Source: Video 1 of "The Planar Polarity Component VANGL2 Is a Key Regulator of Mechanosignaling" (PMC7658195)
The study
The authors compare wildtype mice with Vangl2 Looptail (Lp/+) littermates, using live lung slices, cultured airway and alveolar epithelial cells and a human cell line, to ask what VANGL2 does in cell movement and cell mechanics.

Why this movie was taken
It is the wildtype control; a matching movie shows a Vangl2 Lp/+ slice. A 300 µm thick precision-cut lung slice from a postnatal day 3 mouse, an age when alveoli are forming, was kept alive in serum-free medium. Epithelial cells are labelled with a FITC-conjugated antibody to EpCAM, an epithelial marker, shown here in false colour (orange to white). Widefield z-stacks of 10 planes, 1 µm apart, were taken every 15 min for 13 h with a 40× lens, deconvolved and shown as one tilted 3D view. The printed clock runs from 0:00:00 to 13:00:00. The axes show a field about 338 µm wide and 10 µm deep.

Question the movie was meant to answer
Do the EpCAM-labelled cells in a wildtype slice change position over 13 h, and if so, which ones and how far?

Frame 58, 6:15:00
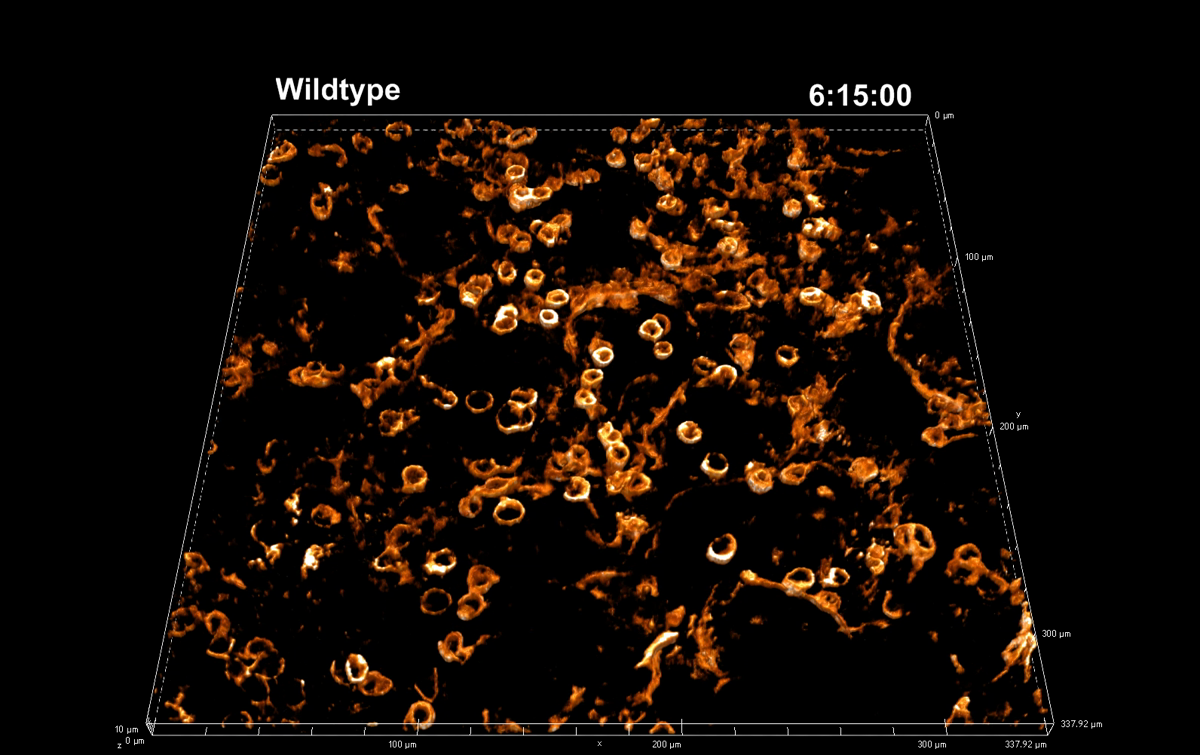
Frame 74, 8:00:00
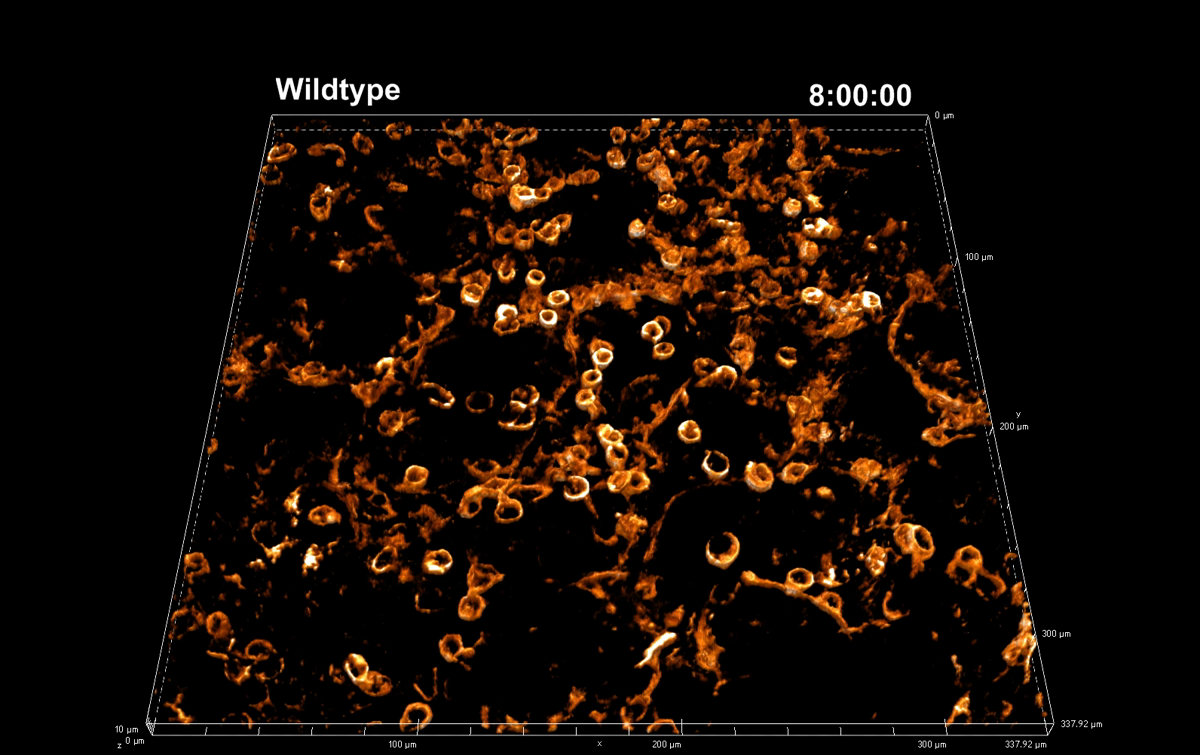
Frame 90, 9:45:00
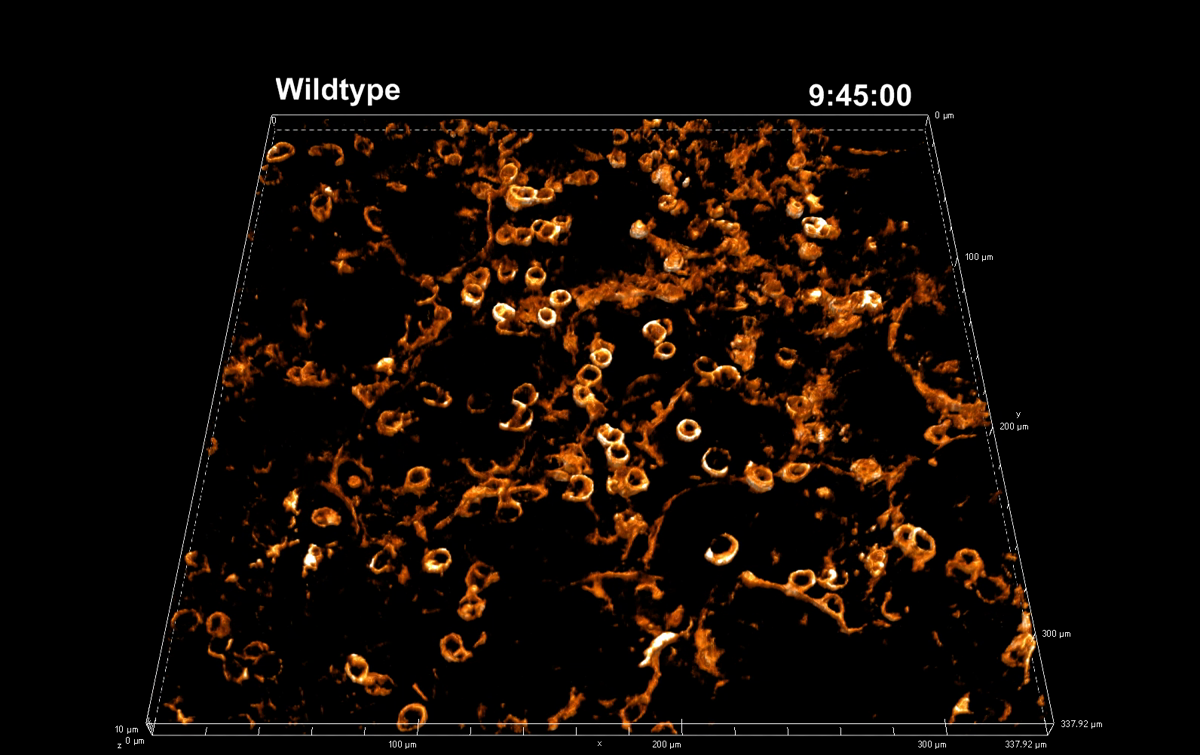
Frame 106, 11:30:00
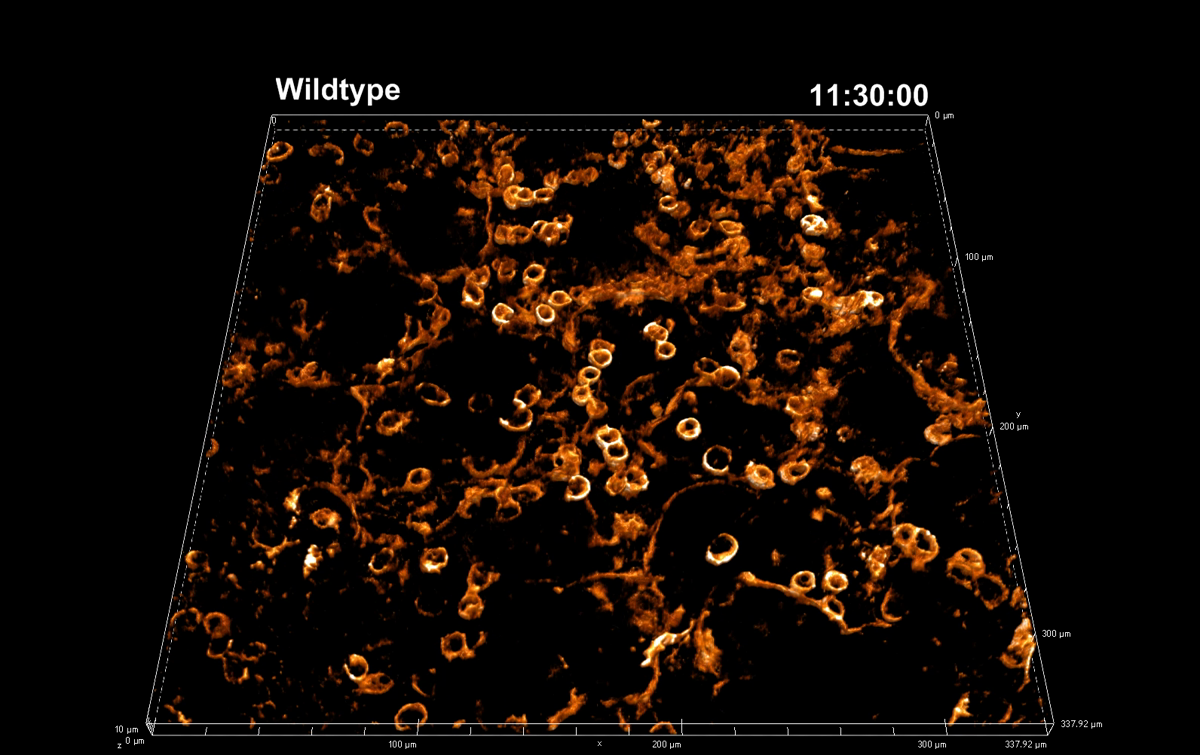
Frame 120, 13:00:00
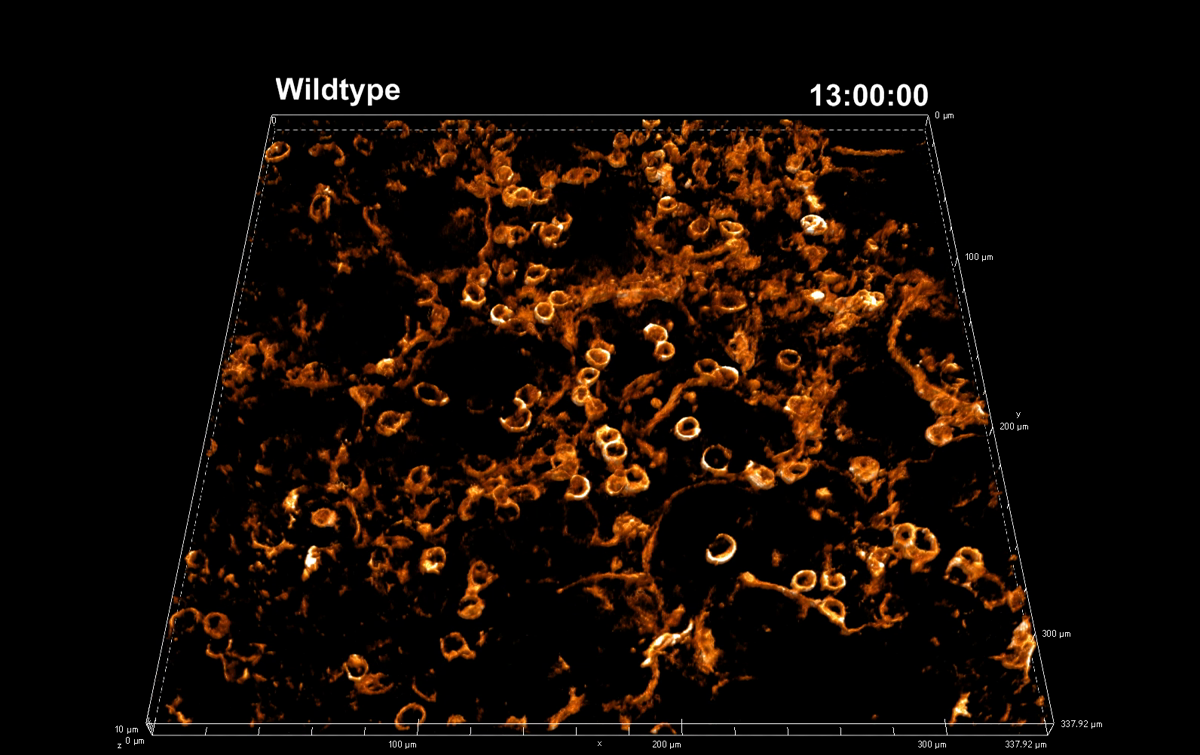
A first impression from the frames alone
Two compact cells on one wall are replaced by a single dim curved profile within about 45 minutes. Seen: the basal bright profile smears at 10:15 and is gone by 10:30. A similar rounded profile appears beside the unmoved tip cell at about 10:45. By 11:00 both have given way to a dim curved profile about 20 µm long, which becomes a diffuse patch by 11:30. Nearby rings keep their places. Known: tracked cells elsewhere in this film move about 0.2-0.7 µm/h, so a 16 µm shift in one or two 15 min steps would be exceptional for crawling. Inference: the candidates are sudden release of wall tension with the wall flipping in depth, detachment of rounded cells, or a rare fast cell movement. The middle position before both cells are lost is not explained by simple fading.

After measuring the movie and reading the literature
Two round lung cells vanish within an hour
In a living slice of newborn mouse lung, two round cells that had sat still on a thin wall for almost ten hours both disappeared from view within about an hour, after a similar round profile appeared briefly beside one of them; the cause cannot be told from this film.

What cannot be settled comes first. This is one event, two cells, in one of two rendered movies. Raw z-planes and nuclear, viability and leukocyte labels are not available, so the cause is untested.

What is seen is clear. Two compact EpCAM-positive cells sit on a thin wall, one at its base and one at its airspace tip, within a few pixels of the same place for almost ten hours. By 10:00 the base cell is shrinking; at 10:15 it is a smeared crescent; at 10:30 it is gone and the wall beside it is broader. At 10:45 a similar round profile lies against the tip cell. At 11:00 both are gone, leaving a dim open cup about 23 um long that becomes a patch and does not recover by 13:00.

Of 5,286 fifteen-minute steps measured on bright structures in this film, the two worst in-place matches are here, 0.20 and 0.25 against a median of 0.93, and the two largest of 254 lasting losses are these sites. Other tissue stays registered. It is not unique across movies: the mutant film has 7 of 7,550 steps below 0.3, mostly in dense tissue at its right edge.

If the middle profile is the base cell, it moved 15-17 um, or about 10 um sideways if it also rose through the stack. That identity is unproven: nothing compact is visible at 10:30, a dim knob appears near the old base, and template matching is inconclusive.

I favour, at about 40%, a local slip or twist of the wall that took the cells out of the imaged depth. The wall changed shape with them, and a neighbouring ring opened just before. The test for recoil is weak: in a regular grid, 4 of 27 nearby patches peaked at 10:30-10:45 against 0.8 expected and 3 of 192 far away, but only 1 of 27 moved strongly, which 18% of other windows and steps match. Shedding, exchange of two cells, an unseen leukocyte and rapid flattening remain open. Crawling is unlikely, since the paper's fastest cells cover about 11 um in 13 h.

The paper does not report it: Fig. 1B shows only the first and last time points, and tracking was in XY. The nearest work, PMC6414680, describes gradual septation and extension and rapid neutrophil-like cells; PMC11949025 describes rapid flattening and soma movement. What is left is one abrupt paired loss, which may be ordinary slice mechanics.

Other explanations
(1) Detachment or shedding of two rounded or dying cells, about 23%. For: an empty-looking cup remains; both cells brightened relative to the field over 9 h (tip 1.30x, base 1.10x, field median 0.84x, though at ranks 0.93 and 0.86 and so not unique); base area fell from 400 to 257 px. Against: no floating cell or debris seen, no death marker. It can also result from a wall slip. (2) Two different cells, the base cell leaving the stack or spreading into the knob and another entering at 10:45, about 15%. This is the first reader's refuting case and is not excluded. For: nothing compact at 10:30; template match of base to middle profile is 0.73 from 9:30 but 0.46, and at another place, from 10:15. (3) An unlabelled fast cell pushing or removing the cells, about 10%. For: rapid non-structural cells, presumed neutrophils, in such slices. Against: not visible here. (4) Rapid flattening of round cells, about 8%. For: known round-to-flat change. Against: two cells in about an hour with a jump between. (5) True crawling, about 4%. Against: 99th percentile apparent step 0.92 um; the paper's motile class reaches 11 um in 13 h. (6) Whole-field drift, bleaching or splice: excluded as the sole cause. Local exit in depth is not excluded.

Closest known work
Nearest: PMC6414680 (opened by keyword), same group, same preparation and label. Same: moving EpCAM cells, septation, clustering, hollowing, extension (mean 1.29 um/h), and rapid non-structural cells in brightfield. Differs: in the passages read, no abrupt paired loss of EpCAM cells. PMC11949025 (opened by keyword): P5 slices; about a quarter of Sftpc-traced cells make a fairly rapid round-to-flat change over 72 h, and somas move 60-100 um through mesenchymal rings. Same: round cells move and flatten. Differs: ordered outgrowth, no paired loss in about an hour. PMC7658195 (opened): source. PMC12876308 (search listing only, not opened): airway repair after laser injury. What is left as new: one abrupt paired loss with a transient middle profile and an immediate wall shape change.

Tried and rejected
Global drift, bleaching and repeated frames: rejected as the sole cause. Depth parallax alone: rejected for the sideways part of the jump, if the profile is the same cell. First lost-object detector discarded because it missed this event; the relaxed one found the tip loss and one other in this film and four in Video 2, but still not the base loss; some Video 2 hits are strands, walls or edges. Hand-placed patch test replaced by a grid: the local excess of peaks remained, but its size was not unusual, so I no longer claim a tissue jolt. Template identity of base and middle profiles: inconclusive. Uniqueness across movies: rejected.

